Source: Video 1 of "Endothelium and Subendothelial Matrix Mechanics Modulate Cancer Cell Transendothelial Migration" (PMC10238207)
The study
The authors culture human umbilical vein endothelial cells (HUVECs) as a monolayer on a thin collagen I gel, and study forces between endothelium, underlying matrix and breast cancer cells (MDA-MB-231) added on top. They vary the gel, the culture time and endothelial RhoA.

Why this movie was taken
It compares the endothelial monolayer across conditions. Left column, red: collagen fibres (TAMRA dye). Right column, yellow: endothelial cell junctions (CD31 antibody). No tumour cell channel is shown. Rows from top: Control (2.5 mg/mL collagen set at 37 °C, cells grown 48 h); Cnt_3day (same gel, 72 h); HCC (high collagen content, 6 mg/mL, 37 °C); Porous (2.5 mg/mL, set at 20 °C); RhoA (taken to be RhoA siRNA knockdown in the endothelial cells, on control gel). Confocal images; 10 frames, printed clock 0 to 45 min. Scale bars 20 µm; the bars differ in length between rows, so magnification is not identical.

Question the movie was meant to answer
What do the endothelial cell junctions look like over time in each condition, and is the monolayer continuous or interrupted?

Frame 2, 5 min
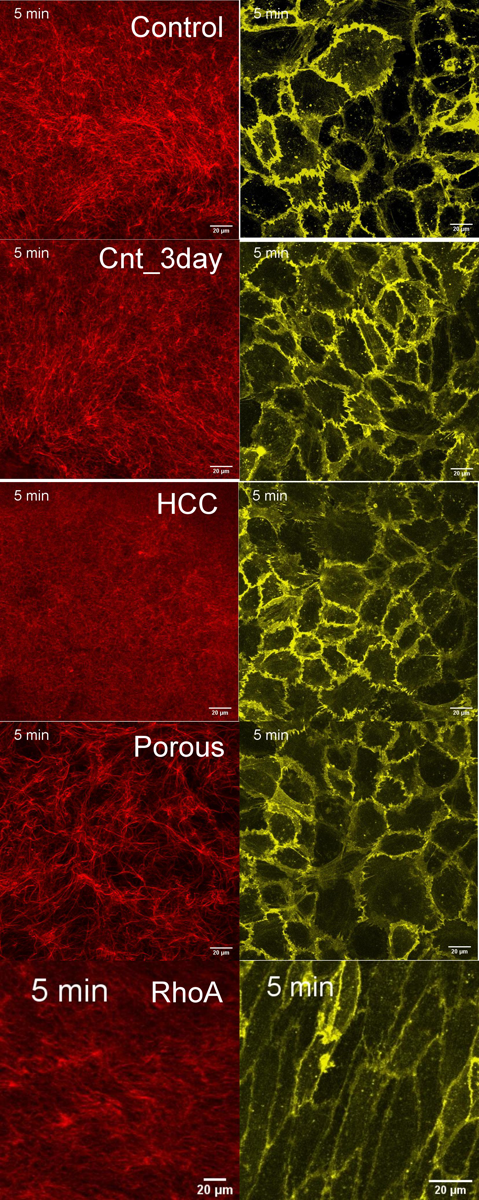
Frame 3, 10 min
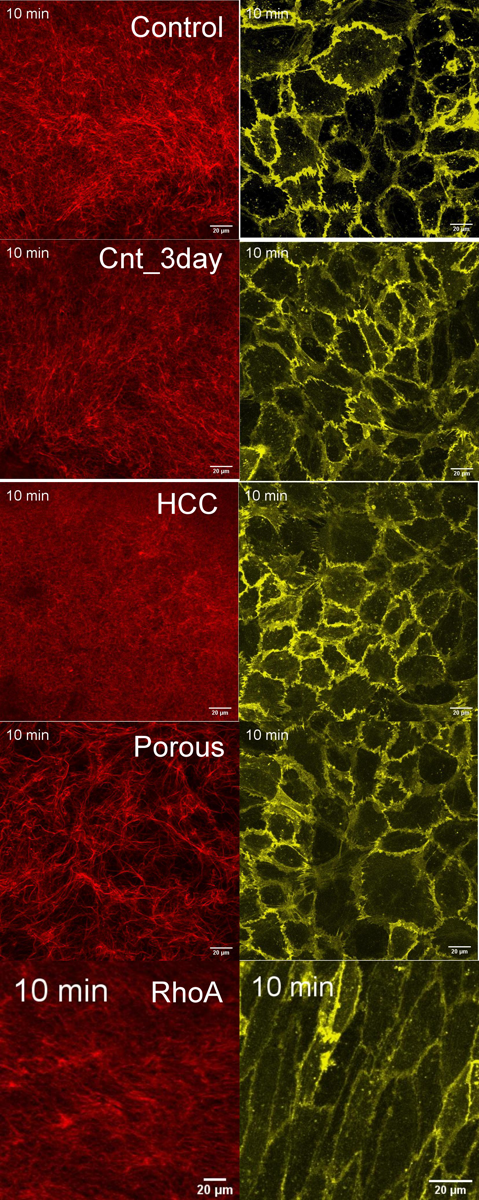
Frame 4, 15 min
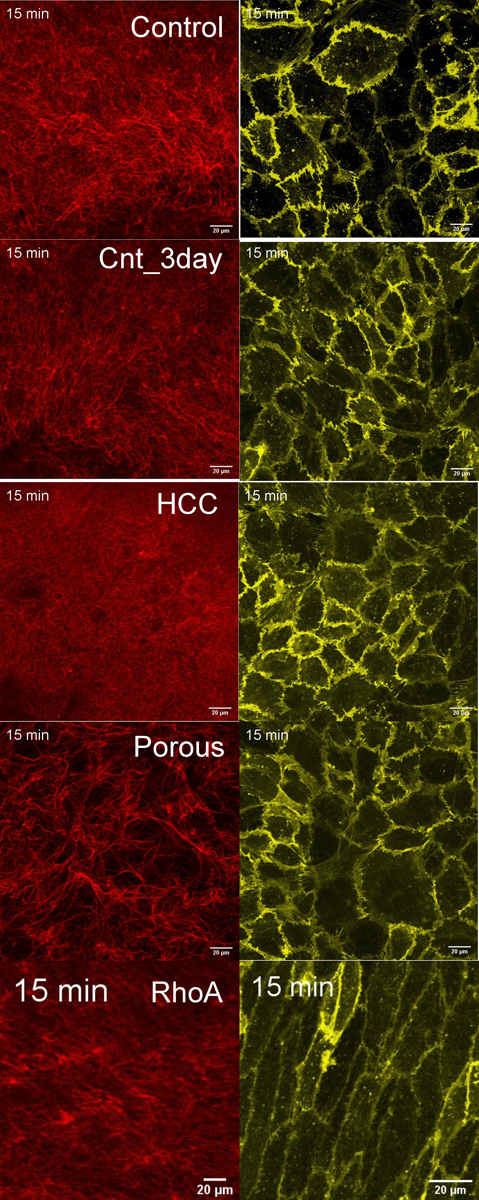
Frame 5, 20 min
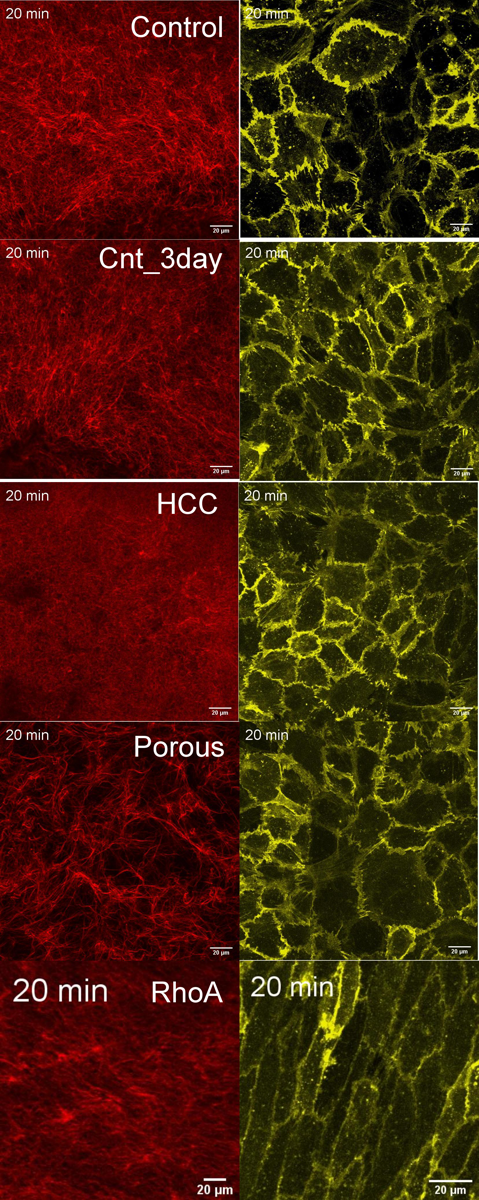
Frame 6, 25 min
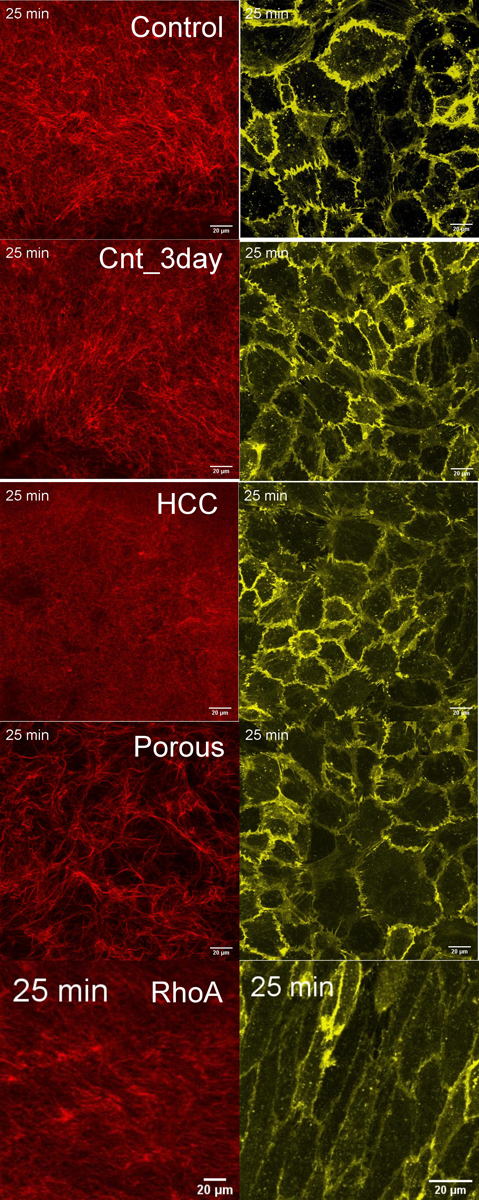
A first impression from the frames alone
A sharply outlined oval with thin parallel strands grows inside a confluent 3-day sheet without becoming a hole. Seen: an oval about 20 µm long appears at 5 min where strands crossed narrow slits. It lengthens to about 45 µm by 45 min, carries one or two fine CD31 lines along its long axis from 20 to 25 min, and keeps puncta and cell-body-level signal. Its neighbours do not visibly tear. Inference: a cell partly hidden beneath its neighbours may be gaining surface in the junctional plane (a radial intercalation-like step), or two overlapped cells may be sliding apart so that their overlap edges show as the parallel lines. The background describes a static single layer and explains neither. Alternatives are a thinning cell or a slow focus change.

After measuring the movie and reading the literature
Dark oval window opens where endothelial cells meet
At one crowded border in a sheet of blood-vessel lining cells, two tiny dark slits became a dark oval about 46 µm long within 45 minutes, split by a thin strand; faint cell-surface stain remained in it, so it is probably a window onto another cell and not a hole, but its depth was never imaged.

One event is described here, and the test that would settle it, a z-stack with nuclei and mosaic membrane label, does not exist for this movie. The growth is seen; the cause is inferred.

Endothelial sheets are usually drawn as tiles, but HUVEC margins can overlap. In the 3-day CD31 panel, two slits crossed by bright strands sit at a crowded border at 0 min. By 5 min there is one oval about 25 µm long. It pauses until 15 min; then a second window opens beside its lower-left rim, and the rim between them becomes a thin strand lasting to 45 min. The final oval is 46-49 µm long and 613-680 µm². Length rises steadily; area does not, partly because outlines fragment. The first reader's "one or two lines" is mainly this septum.

Drift and global defocus are excluded: shifts are at most 0.6 px and sharpness is flat. A purely local height change is not excluded. A true hole in the same panel falls to 0.11-0.16 of panel median; the oval stays at 0.42-0.52 in 10 of 10 frames. Its territory fell from border-bright 80 to 27 while its surroundings fluctuated without falling.

Two measurements cut the other way. From 5 min the oval is among the four darkest of 29-39 dark regions in 9 of 9 frames, and its puncta are sparse. So "cell-body-level" is generous, and a hole with residual stain keeps 0.13.

My preferred reading, 0.55, is that overlapping margins withdraw and expose another CD31-bearing surface. A hidden cell inserting into the sheet gets 0.17, in-plane spreading 0.09, local focus 0.06.

No repeat was established. None of the five other movies has a CD31 junction channel. One HCC-row lobe looks similar but joins an existing dark cell and is clipped. The RhoA row was not measured, so nothing can be said about conditions.

The paper cites the video only for full integrity. Fig 2c shows stills, Fig S15 a tumour-induced gap, and Note 6 calls this density seamless. I found no mention of the oval.

The nearest opened paper, PMC4320108, shows confluent HUVECs gaining and losing overlap through local lamellipodia; JAIL are typically 1-5 µm (PMC7815704). What is left as new is the size and the septum, in one event: a new case of a known kind. Ten searches without an intercalation match (including) are not proof of absence.

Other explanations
1. A mostly hidden, distinct cell gains free surface (radial-intercalation-like): about 0.17. For: becomes cell-sized with stain and puncta. Against: nucleus unknown; no complete jagged junction ring of its own is seen (by eye); the septum and slit start fit uncovering at least as well. Needed test: nucleus and z-stack, not available.
2. A hole, paracellular or transcellular, with residual stain or out-of-focus light: about 0.13. For: smooth rim, rounded neighbouring windows with a septum, darker than most bodies, sparse puncta. Against: 0.42-0.52 of panel median against 0.11-0.16 in the true hole; published tunnels reach about 10 µm radius and were toxin-induced.
3. An ordinary cell spreading or thinning in plane: about 0.09. For: other dark cells in this panel enlarge. Against: nothing cell-sized at the spot at 0 min.
4. Local focus or height change: about 0.06. Against: neighbours and panel sharpness stable. Global measures cannot exclude a purely local height change.

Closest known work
Nearest, passages read: PMC4320108: confluent HUVEC local lamellipodia protrude past the VE-cadherin belt and withdraw, transiently changing overlap at baseline. Same: overlap gained and lost. Differs: small lamellipodia, GFP-actin/VE-cadherin. Left as new: only the size (about 46 µm), the septum and the CD31 view, in 1 event.
PMC7815704 (passages read): review; JAIL of 1-5 µm overlap neighbours and retract. Differs in scale and marker.
PMC5738342 (passages read): large JAIL overlap neighbours at cell poles. Differs: angiogenic migration, no window.
PMC12454053 (passages read): TNF-alpha gap/JAIL cycles. Differs: true gaps, stimulated.
PMC5490010 (passages read): toxin-induced transcellular tunnels in HUVEC, about 10 µm radius. Same: rounded opening. Differs: real holes.
PMC6119192 (not opened, abstract only): junction-based lamellipodia in endothelial rearrangements in vivo.
Searches on intercalation and multilayer overlap gave no direct match.

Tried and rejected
Drift, panel sharpness and brightness do not explain the oval. A true hole was tested against a visible hole in the panel and disfavoured. No collagen change. Automatic bright-to-dark search in four rows returned many sites, and several of those viewed were ordinary border motion; it found the black hole and the oval, but gave no usable event count; Control unusable, RhoA not included. Porous site: an existing cell. Lower-right 3-day cluster: ordinary cells shifting and enlarging. HCC look-alike not accepted as a repeat. Threshold outlines fragment at 20-40 min, so no growth rate is fitted. "Cell-body-level signal" was narrowed: the oval is at the dark end.

